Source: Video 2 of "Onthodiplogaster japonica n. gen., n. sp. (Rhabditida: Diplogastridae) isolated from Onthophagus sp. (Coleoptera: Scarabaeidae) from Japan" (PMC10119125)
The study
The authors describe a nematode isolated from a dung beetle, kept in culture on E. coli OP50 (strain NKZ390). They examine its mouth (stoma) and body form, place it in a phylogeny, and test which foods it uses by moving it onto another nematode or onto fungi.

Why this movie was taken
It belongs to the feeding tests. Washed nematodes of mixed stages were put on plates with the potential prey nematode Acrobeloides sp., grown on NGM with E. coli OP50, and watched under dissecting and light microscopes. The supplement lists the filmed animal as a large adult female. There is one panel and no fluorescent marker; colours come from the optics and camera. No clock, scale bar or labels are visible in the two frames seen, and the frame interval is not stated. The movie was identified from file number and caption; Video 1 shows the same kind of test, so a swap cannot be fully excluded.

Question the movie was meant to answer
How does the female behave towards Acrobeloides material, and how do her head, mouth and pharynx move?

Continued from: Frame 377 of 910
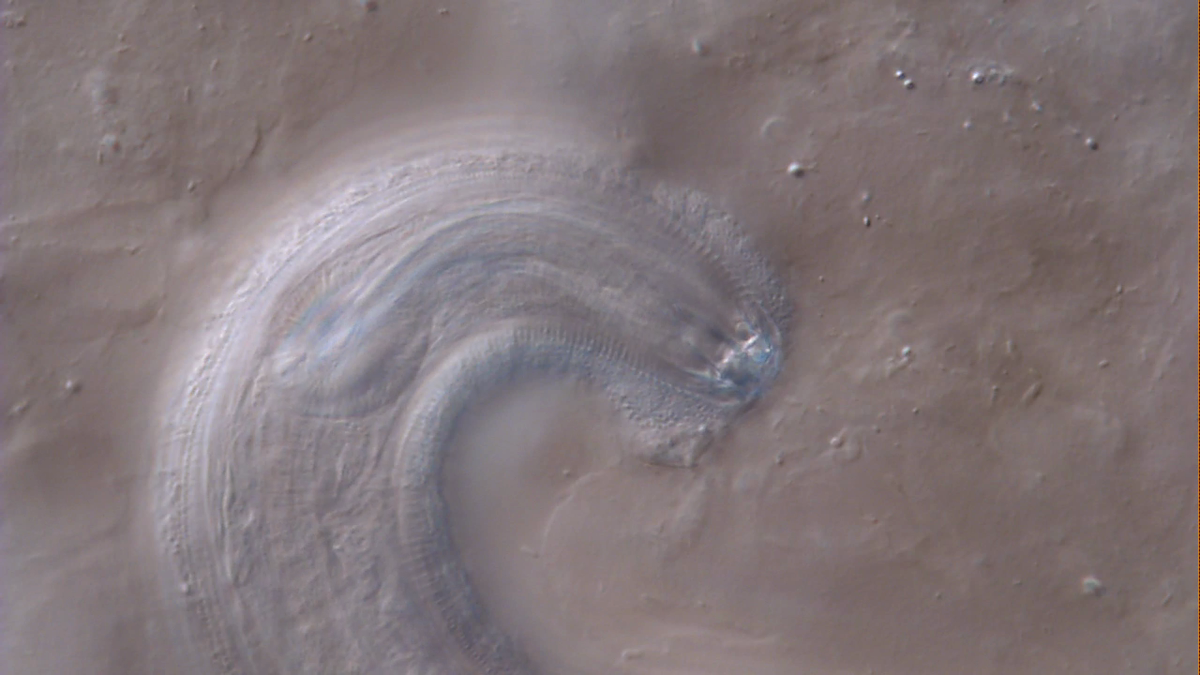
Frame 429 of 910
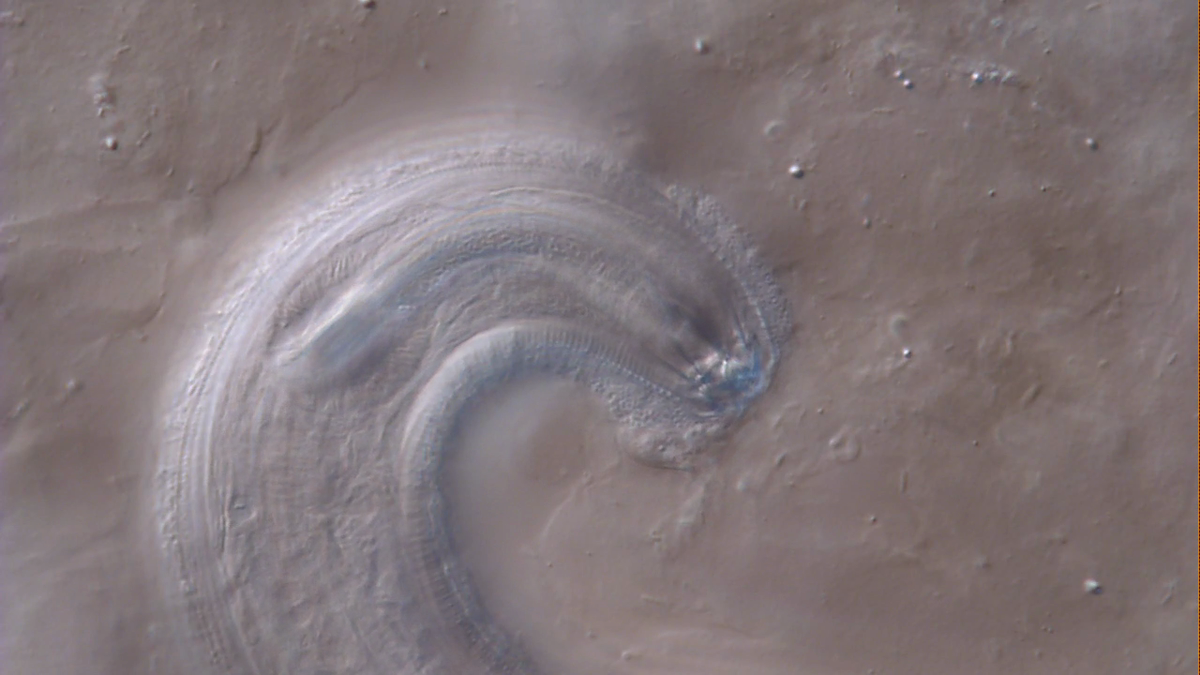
The female's pharynx runs through its fastest bout, then slows as her mouth turns back toward the prey. Four strokes occur here, near frames 389, 400, 411 and 423, about 10 to 12 frames apart and each open for only about 5 to 7 frames. In every one the bulb's broad cuticle plate splits into thin separated lines and re-forms, as radial muscle contracts and the elastic lining recoils.

During the first three strokes her head tip stays turned away and the prey remnant lies still. From about frame 413 the stoma swings toward the inner side of the head bend while the trunk stays put, reversing the earlier move away. The fourth stroke then deforms the remnant against her lips, and it relaxes again afterwards. Anterior body-wall muscles are probably re-aiming the lips, so my suggestion that she was loosening her hold described only a temporary release.

The rapid bout may be a different pumping mode from the slow pulls on prey. *Pristionchus* also pumps more slowly during predation (PMC5677172), but what she takes in here cannot be seen, and no material is seen entering the stoma.

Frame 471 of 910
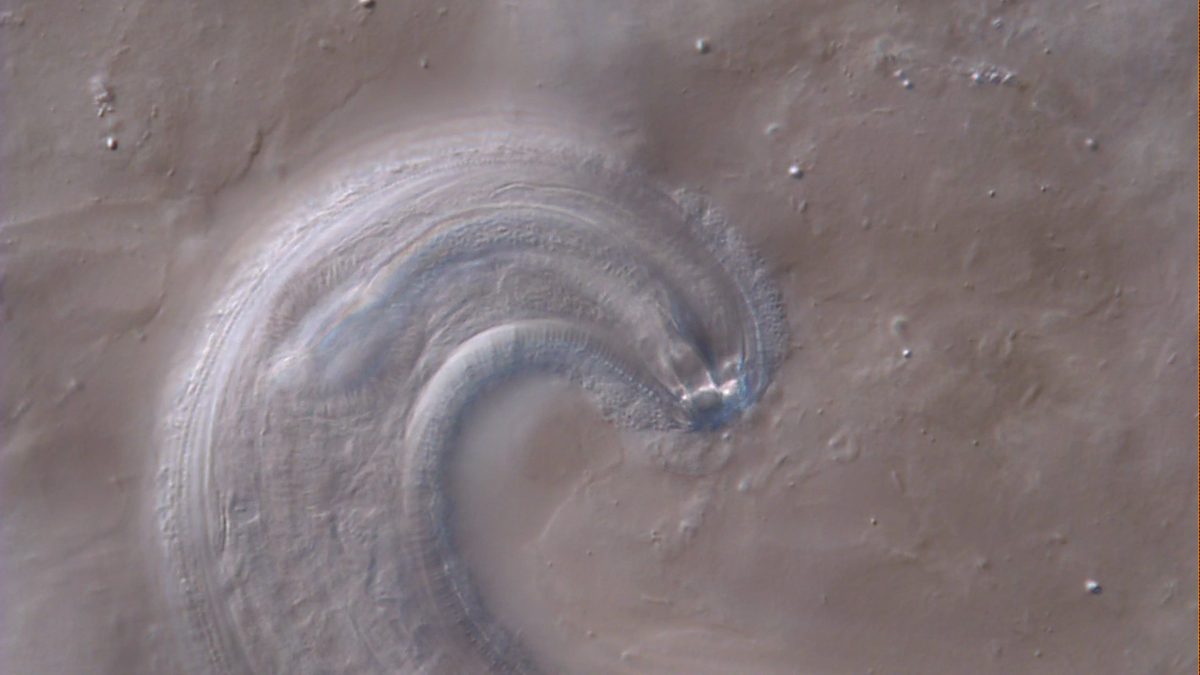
The female's pharynx returns to long, slow strokes once her lips are back on the prey, and her stoma changes shape with each. Early on, thin separated lines replace the broad cuticle plate of the median bulb, while the splayed stoma walls draw together into a compact, bright pair. The bulb plate and splayed stoma then return and hold, before both switch again at the end. The first stroke stays open for about 10 frames, nearly twice as long as those made with the mouth turned away. The inner body-wall annuli stay sharp throughout, so radial muscle opening the pharyngeal lining explains this better than refocusing. The stoma moves with the pump, either pushed by the anterior corpus or moved by muscles of its own firing in the same cycle. No tooth strike can be resolved.

The prey remnant flattens and loses its folds at each stroke, then regains them during the rest. That reversal suggests suction or lip pressure deforming soft material, so a smoother look in any one frame need not mean emptying. Nothing is seen entering the mouth.

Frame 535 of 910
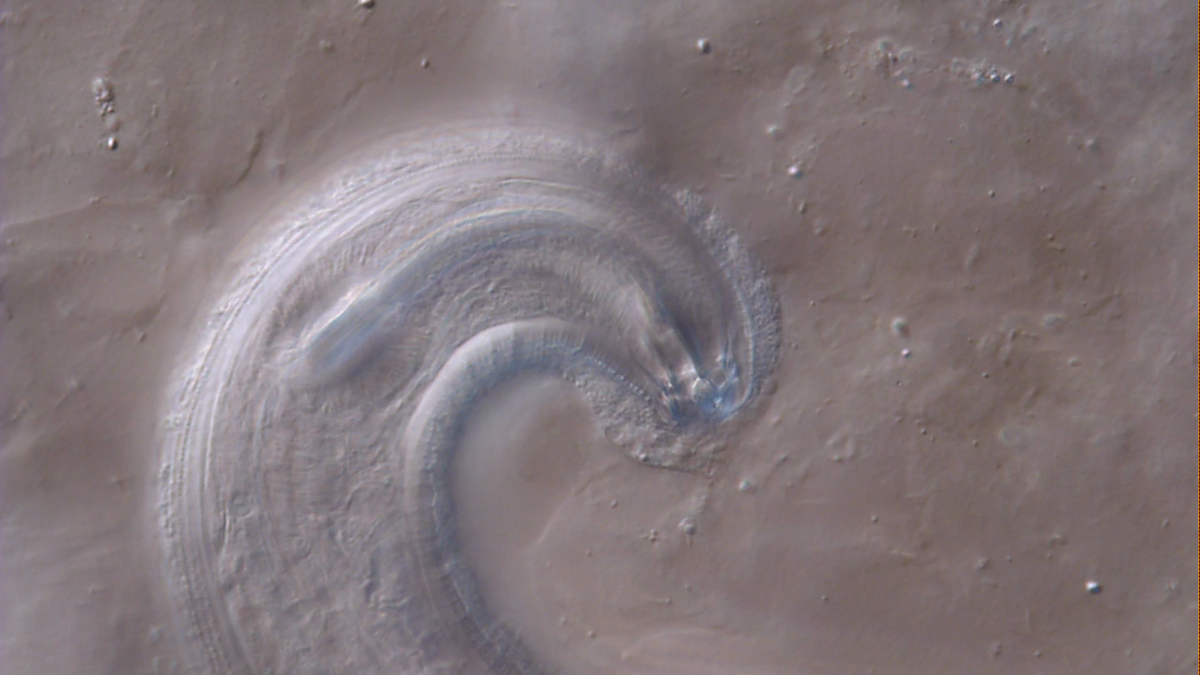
The female's pharynx relaxes, rests, makes another stroke and relaxes again, which strengthens the link between pump, stoma and prey. The median bulb's broad cuticle plate returns and holds while the stoma walls splay. Midway through the interval, thin separated lines replace the plate and the stoma draws into a compact, bright pair, then both revert. The open state lasts about 12 frames, and the stroke peaks about 36 frames after the one before, so contraction fills roughly a third of each cycle in this slow, regular phase.

The prey remnant spreads out as a folded flap at rest, shrinks against the lips at the stroke, then spreads again. Suction or lip pressure probably deforms soft material that recoils on release. After the stroke a few bright droplets stand out in a thinner flap, so the remnant has been rearranged rather than returned exactly to its former state, but there is no clear loss to show swallowing.

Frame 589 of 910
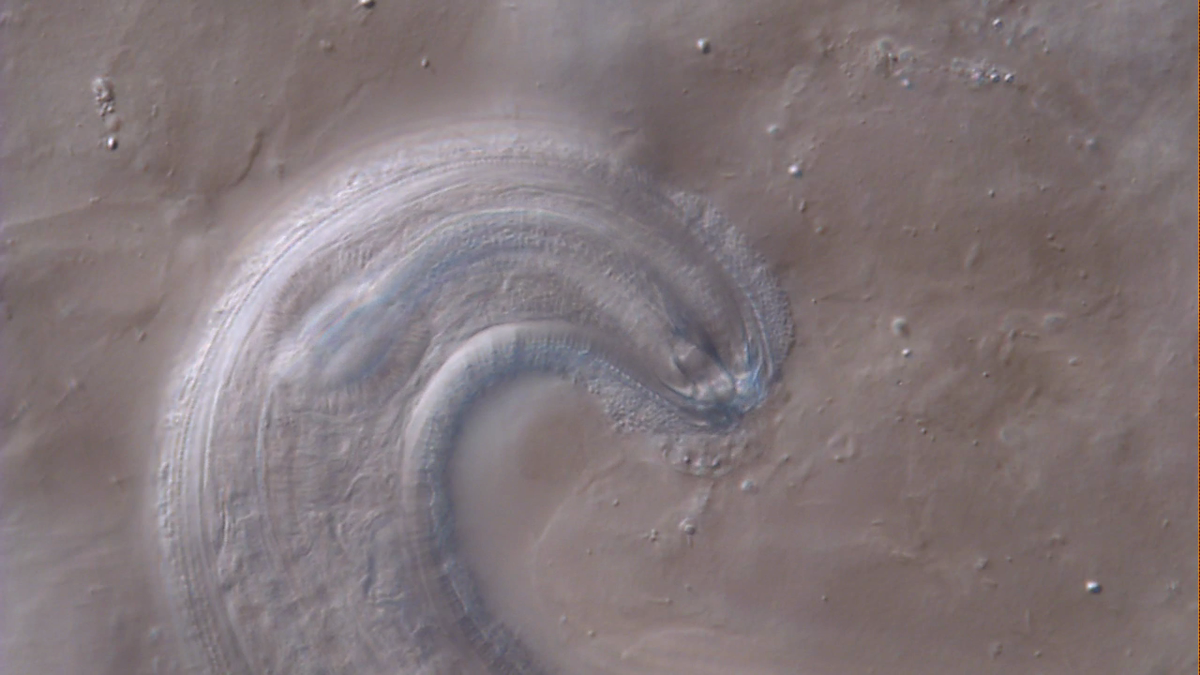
The female's pharynx makes one complete stroke and begins another after a longer rest, while her lips shift over the prey between them. At each, thin separated lines replace the median bulb's broad cuticle plate and the stoma draws into a more compact form. The slow rhythm of the previous intervals continues, with peaks about 40 frames apart.

During the rest the stoma moves toward the outer side of the head bend while the trunk stays still. Anterior body-wall muscles are probably re-aiming the lips before the next stroke.

The prey flap shrinks to a small cluster with three or four bright droplets at each stroke and spreads again during the rest, so its deformation remains reversible. When spread, it lies against a layer of fine, closely packed grains along the neck, with similar grains on the outer side of the head. That layer has been there since the start, when the intact-looking prey lay outside it, and the flap keeps its own folded margin and much larger droplets, so the two are different materials. The layer is probably bacteria. Nothing is seen entering the stoma.

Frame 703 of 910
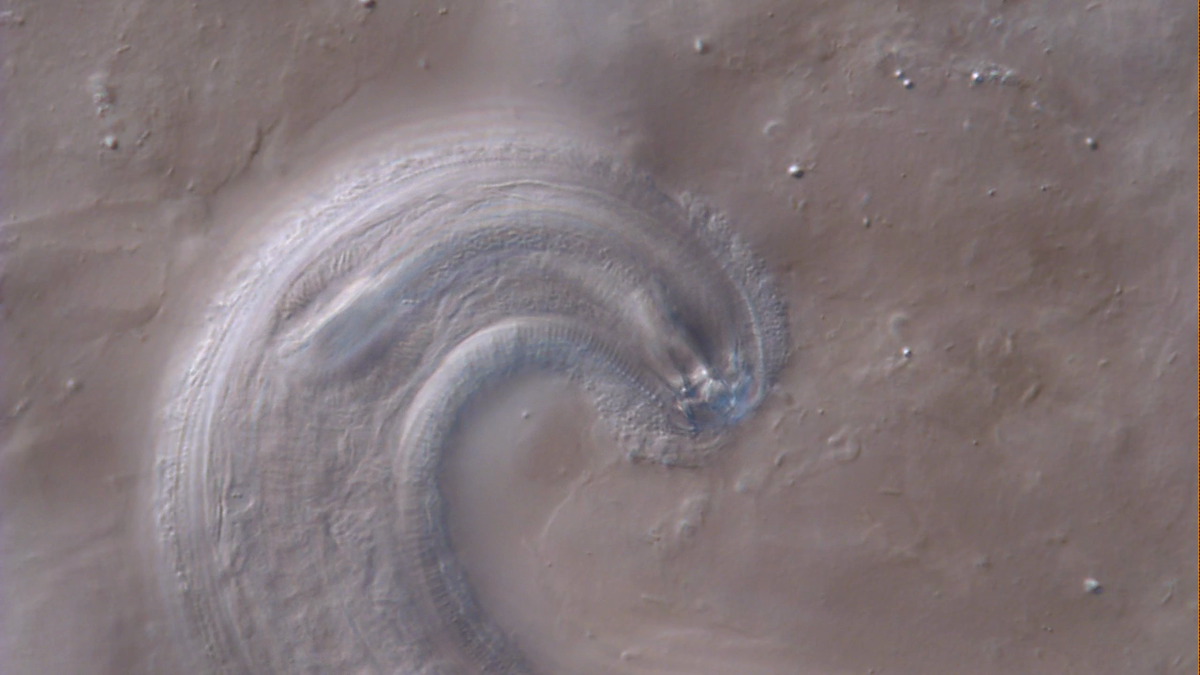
The female's pharynx pumps repeatedly, shifting from slow strokes to a second quick bout. The stroke under way at the start ends, another follows near frame 613, and after a rest four short ones come near frames 645, 659, 677 and 691. Each time the median bulb's broad cuticle plate splits into thin separated lines and re-forms. The quick strokes stay open for about 6 frames and follow each other by 14 to 18 frames, against about 10 frames for the slower one before them. As in the first quick bout, they begin while her lips are turned toward the outer side of the head bend; the lips come back by the end, when the pharynx rests with its lining closed.

During this last rest the stoma walls look bright and splayed, partly because focus has moved, and no tooth strike is resolved.

The prey remnant is a small cluster of bright droplets in a thin flap, which is pushed and drawn about by the strokes. Its droplets can no longer be seen by the end, but the focal shift overlaps with their loss, so they may be either taken up or simply out of focus. No material is seen entering her mouth.

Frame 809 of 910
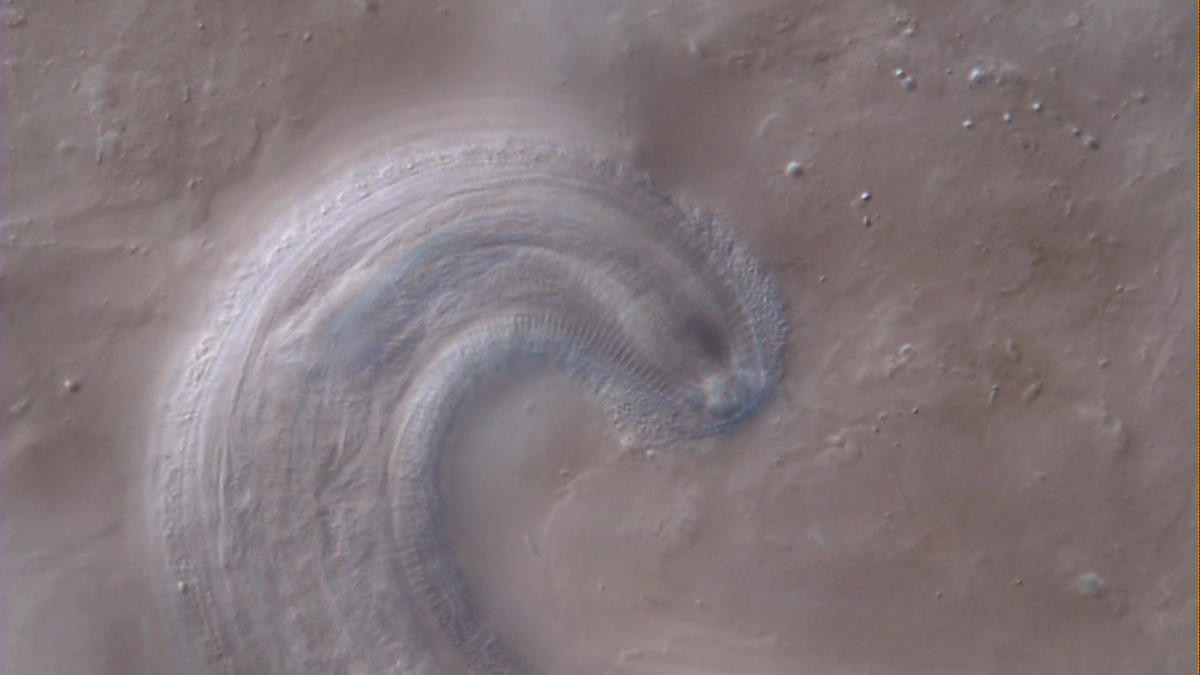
The female's pharynx makes three slow strokes, and over them the prey remnant disappears into or under her lips. Near frames 717, 739 and 781 the bulb's broad cuticle plate splits into thin separated lines while the stoma draws into a compact, bright form, then both revert. The plate fades again at the end as focus rises, so that late fading alone is not another stroke.

At the first stroke the flap is pulled up against her mouth, and only a small folded tuft slides back out. At the second it is drawn in again and leaves a few wisps, and these are gone by the third. Shortly afterwards, with nearby agar marks in sharp focus, only a faint line remains where the flap lay. Refocusing therefore does not explain the loss. Ingestion by suction is the simplest cause, though some remnant could be held in the mouth or hidden beneath the head, and no particle can be followed down the lumen.

A layer of fine, closely packed grains borders both sides of the head throughout. It is probably *E. coli* held in the fluid film around her, and it persists after the prey flap has gone, which confirms that they were separate.

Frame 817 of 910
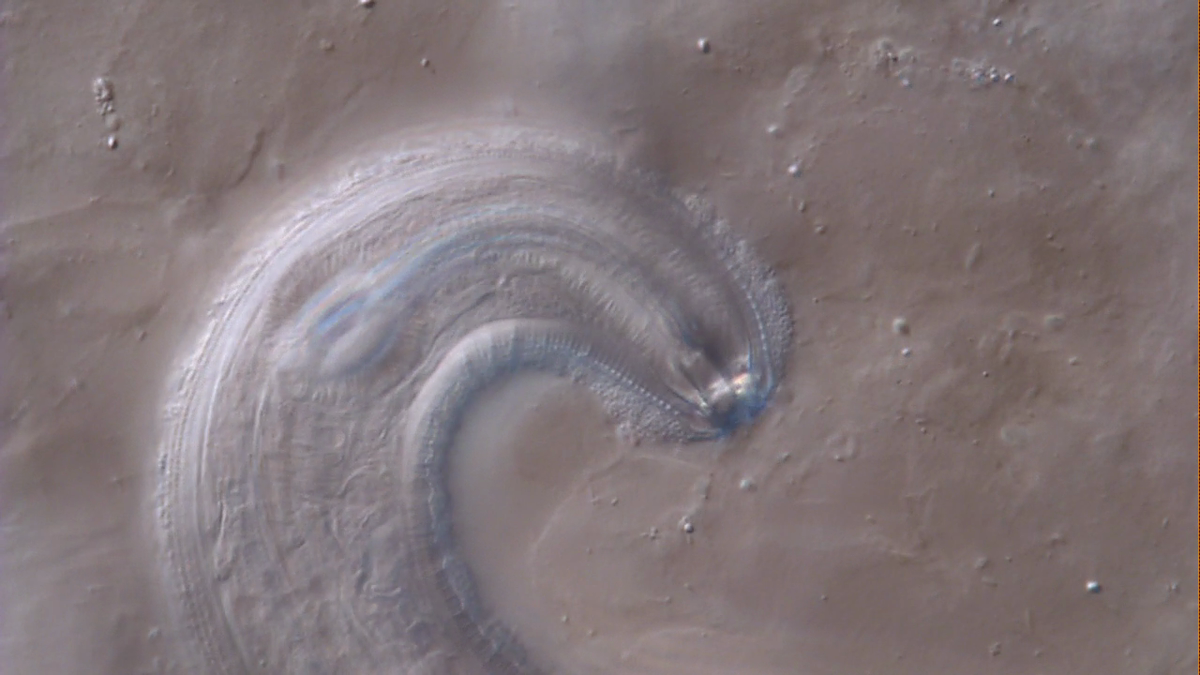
The female's pharynx is opening for another stroke, with her head still curled and her trunk still. Within these few frames the faint bulb lining becomes two separated lines around an open lens, and the stoma walls draw into a compact, bright form. Focus moves deeper at the same time, bringing the agar particles and the cuticle edge into view, so sharpness alone could mislead. The open lens and compact stoma nevertheless match earlier strokes and not the broad plate seen at rest, so radial muscle is probably contracted here.

The deeper view also helps identify the granular material. Along both sides of the head, the cuticle now appears in section as a thin beaded line of annuli, and the grains lie outside it. That makes body-surface texture unlikely and favours bacteria, probably *E. coli*, held in the fluid film. The layer keeps its width on both sides and ends near the lips. Little or nothing of the prey is visible beyond the lips, and no grain is seen entering the stoma.

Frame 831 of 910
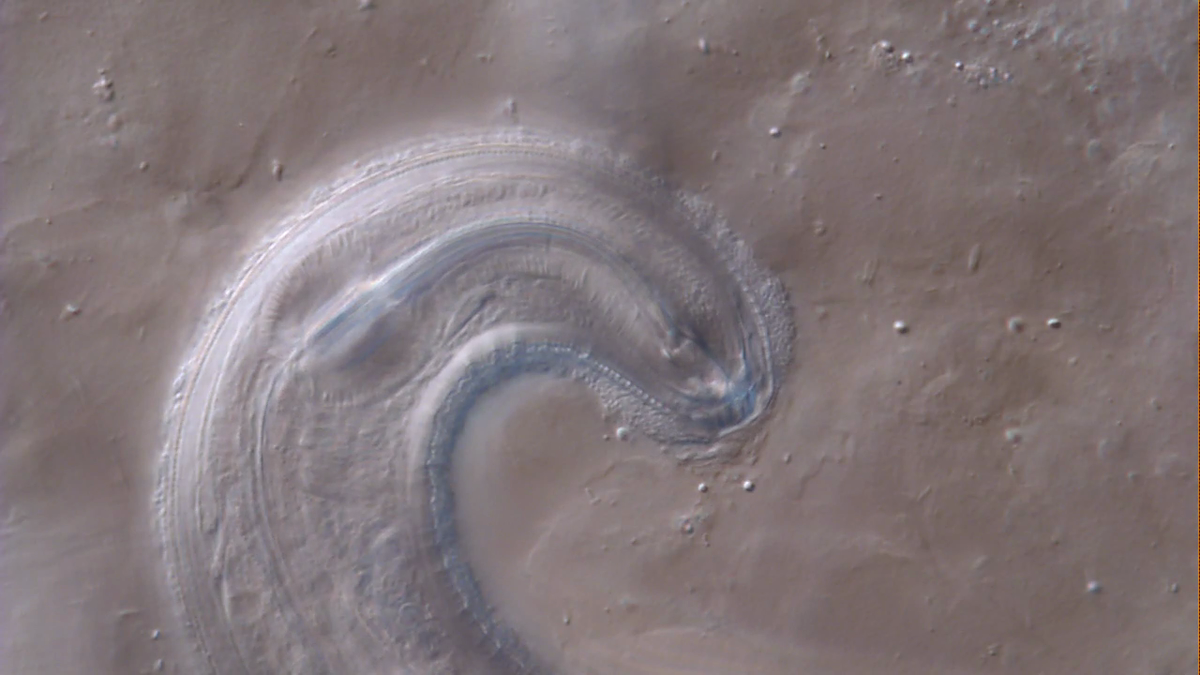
The female's pharynx is finishing a stroke and returning to rest. In the median bulb, the separated lines of the lining draw together into the broad cuticle plate, which becomes continuous with a band along the corpus lining and then persists. The compact, bright stoma spreads at the same time. This matches the closing half of earlier strokes; focus is still moving deeper, but the plate re-forms within the first few frames and then stays.

Radial muscle in corpus and bulb is probably relaxing together, letting the elastic cuticle close the lumen. As the stoma spreads, a thin folded fringe emerges just beyond the lips, as prey material did at earlier releases. It is probably a remnant of prey tissue or cuticle that had been drawn into the mouth and now slides partly back out, although lip tissue or the fluid film could look similar and the deeper focus may add to its clarity. The granular layer outside the cuticle stays in place, and no grain is seen entering the mouth.

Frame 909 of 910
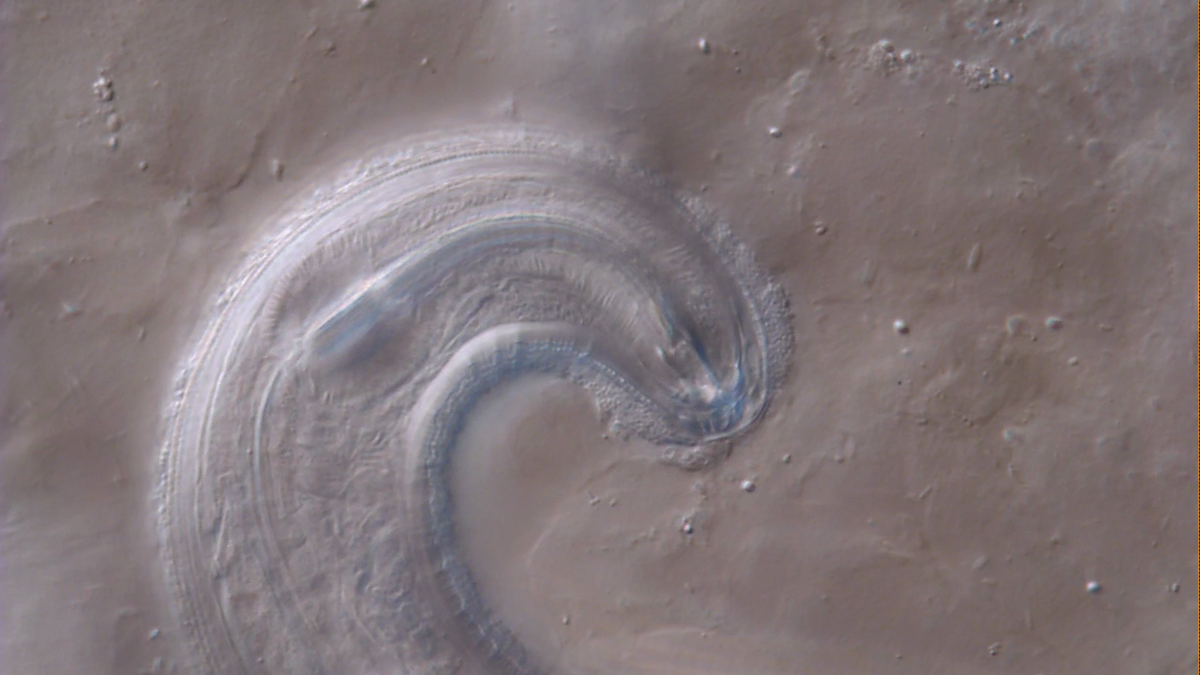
The female's pharynx makes three strokes, two in close succession near frames 850 and 864 and one near frame 898, and the deep focus shows how each is passed on. As the bulb's plate parts into an open lens, the refractile base of the stoma slides toward the lips by about a fifth of the bulb's length, then returns as the bulb shuts. Just as the bulb closes, the lumen lines within the isthmus shift and spread for about four frames, then narrow again. The trunk stays still and in focus. This fits a relay, in which the corpus and bulb fill and the isthmus then opens to pass food back, as described in *Neodiplogaster* (PMC4873264).

Between strokes the stoma is re-aimed slightly, probably by anterior body-wall muscles; no tooth strike is resolved.

The folded fringe at her lips tightens into a small tuft at each stroke and loosens afterwards, so it is probably a last prey remnant held at the mouth. A free droplet nearby shifts away from her lips and fades while its neighbour stays sharp, so it was not swallowed. The film shows pumping on prey material that shrank and vanished, but not how the prey was opened.

